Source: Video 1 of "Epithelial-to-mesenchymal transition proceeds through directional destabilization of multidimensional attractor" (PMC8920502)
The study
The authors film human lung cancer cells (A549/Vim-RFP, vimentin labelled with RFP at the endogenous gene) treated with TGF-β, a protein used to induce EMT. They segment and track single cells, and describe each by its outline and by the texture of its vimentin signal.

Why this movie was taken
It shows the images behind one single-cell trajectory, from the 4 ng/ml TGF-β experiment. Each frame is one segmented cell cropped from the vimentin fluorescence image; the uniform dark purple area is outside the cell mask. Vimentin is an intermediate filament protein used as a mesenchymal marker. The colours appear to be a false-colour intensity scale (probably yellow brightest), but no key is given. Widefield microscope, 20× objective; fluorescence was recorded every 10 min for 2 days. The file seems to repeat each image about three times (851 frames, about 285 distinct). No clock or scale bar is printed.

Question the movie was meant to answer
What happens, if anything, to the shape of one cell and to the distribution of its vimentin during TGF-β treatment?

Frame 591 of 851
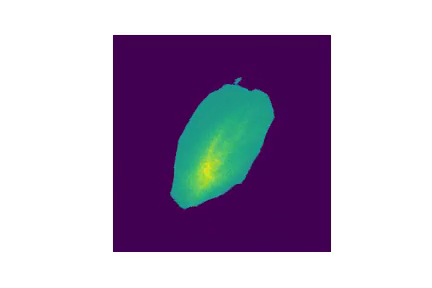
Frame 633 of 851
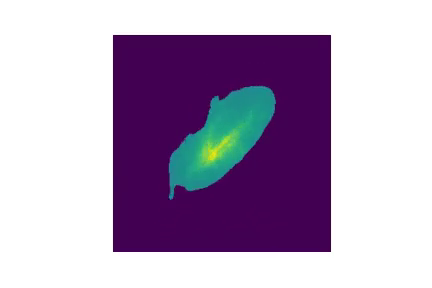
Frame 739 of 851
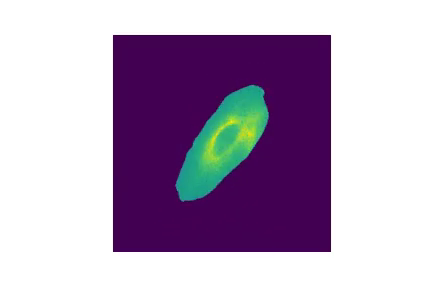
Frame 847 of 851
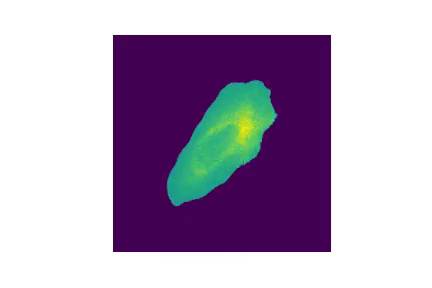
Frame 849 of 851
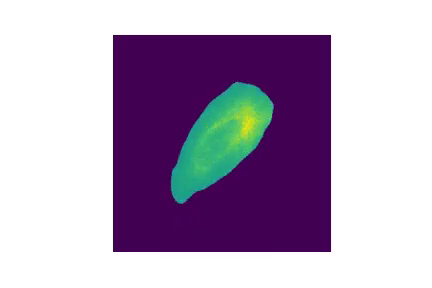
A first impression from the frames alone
The dense vimentin focus changes poles by hand-over while the pointed cell end stays put. Seen: at about 33.5 h (606) the vimentin peak lies between the dim oval and the cell's pointed end. At about 38-41 h (679-739) vimentin is strong at both ends of the streak, then at the ring's pole and in a separate patch on the far side. From about 42 h (752) the far patch dominates and stays there to the end. The cell is again pointed at the original end (776-824), so vimentin polarity reverses relative to shape without an obvious shape reversal. Established: vimentin often concentrates near the centrosome and Golgi, whose position relative to the nucleus is regulated in migrating cells. Inference: two foci coexisting and trading dominance suggests redistribution between two collecting sites, or the nucleus passing a fixed centrosome, rather than one focus sliding along. This could be an internal repolarisation event late in TGF-β treatment.

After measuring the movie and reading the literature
Vimentin bright spot changes sides of the nucleus
In one TGF-β-treated lung cancer cell, the brightest vimentin patch switched once, late in the film, from one side of the probable nucleus to the other, with both sides bright for a time in between, while the same end of the cell stayed the narrower one.

Limits first: this is one event in one cell. No second cell, untreated cell, nuclear label, Golgi or centrosome label is available, and Video 2 is a simulation. Cause, recurrence and any dependence on TGF-β are untested.

The film follows a lung cancer cell by its vimentin. The first reader said that the brightest vimentin left one end of the probable nucleus and appeared at the other by hand-over, while the pointed cell end did not move.

The change of side is real. The peak lies towards the lower left in 25 of 25 images at frames 606-680 and towards the upper right in 39 of 39 at 735-851, whichever axis or centring is used. Hand-over is well supported: two separate maxima occur in 18 of 18 images at 681-734 (17 with one axis setting), against 1-3 of 40 at 561-680. The ratio of the patches passes 1 at 729 and exceeds 2.6 by 763, about 40.7-42.7 h, after earlier wavering at 691-721. The narrower end is constant in the sampled images after 680, but only in two thirds at 600-680.

Several results weaken a simple two-site picture. The peak shifts only 29-39 pixels at the exchange. A streak links the two sides from about 613, and the upper-left side of the ring is as bright as the lower-left pole at 729-753. Over the whole film the mass lies in turn at the upper-left side, lower-left pole, lower-right side and upper right, as slow rotation or orbiting would give. The cell also shrinks before the ring appears, so thickness may matter. The sliding control is imperfect, with steps up to 24 pixels.

I favour redistribution within a perinuclear cage (about 50%), with rotation or orbiting next (25%). The ring's centre stays near mid-cell during the exchange, which argues against the reader's fixed-centrosome alternative then, though not before 680. Images seem scaled one by one, so real gain and loss are unknown. A centrosome or Golgi cause is conjecture.

The paper describes only a localised-to-dispersive change and averages texture over directions; no opened figure plots vimentin position. The nearest opened work shows Golgi encircling the nucleus and compacting again through the cell cycle. What is left as new is a single vimentin example, of modest interest. The authors' transmitted-light images could reveal the nucleus and test it.

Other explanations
(a) Rotation of the nucleus with its cage, or gradual travel of the mass round the nucleus, about 25%. For: over the film the mass lies at the upper-left side (about 300-570), lower-left pole (580-625), lower-right side (655-675), then upper right; bright upper-left flank at 729-753. Against: two maxima in 18 of 18 images before the exchange and jumps. 
(b) Nucleus sliding past a fixed vimentin or centrosome site, about 10%. Against: ring centre near 0.5 of cell length while the peak shifts 29-39 px. Not excluded before 680, where the nucleus could not be tracked; by eye the oval shifts no more than about 15-20 px. Substrate motion is lost in re-centred crops.
(c) Thickness or focus in widefield, about 13%. For: area falls from about 8,340 to 5,330 px before the ring appears. Against: the new pole dominates in 39 of 39 images afterwards while area stays roughly 4,900-6,900.
(d) Track swap or bad mask, about 2%. Against: overlap of successive masks has median 0.85, and none of the eight lowest values falls at 697-765; shape and ring continue.
(e) Per-frame display scaling cannot move the maximum within a frame; rejected for position, not for amount.

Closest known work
Nearest opened: PMC7290758 (opened by keyword). RPE1 live imaging: Golgi compact in G1, encircling the nucleus in G2, compact again at separated centrosomes. Same: focus, ring, focus geometry around a nucleus in motile cells. Differs: Golgi not vimentin, and tied to the cell cycle; no division is seen here.
PMC7500656 (opened by keyword): mammary cells with or without TGF-β scored per time step for Golgi ahead of or behind the nucleus. Same: side of nucleus, TGF-β. Differs: Golgi, micropatterned lines. Companion PMC6343588 could not be opened.
PMC11285968 (opened by keyword): vimentin accumulates at the centrosome in fibroblasts; its loss impairs centrosome repositioning. No pole exchange in the passages read.
PMC12237251 (opened by keyword): engineered motors cluster vimentin at the nucleus in about 10 min; forced.
PMC11720119 (opened by keyword): lung cancer cells, TGF-β, live imaging; no pole switch in the passages read.
PMC11647624 (abstract opening only): vimentin at nuclear concavities.
Left as new: one time-resolved instance of a vimentin pole exchange without an obvious outline reversal. No opened paper shows that, but the searches reached only open titles and abstracts.

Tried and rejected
Dark-blob nuclear detector: ring score 13-36 at 685-851, but 5-14 before about 680, where it locks on cell ends, so earlier nuclear positions are by eye. First full-movie run gave no output. Robustness to axis and centring tested: pole counts unchanged, dip counts at 735-764 vary 4-8 of 10. Absolute gain or loss not measurable because of scaling. Speed and direction not recoverable from the crops. My earlier statement that the peak moves 45-50 px during the exchange was wrong and is corrected to 29-39 px. Track swap and scaling rejected as causes of the position change.

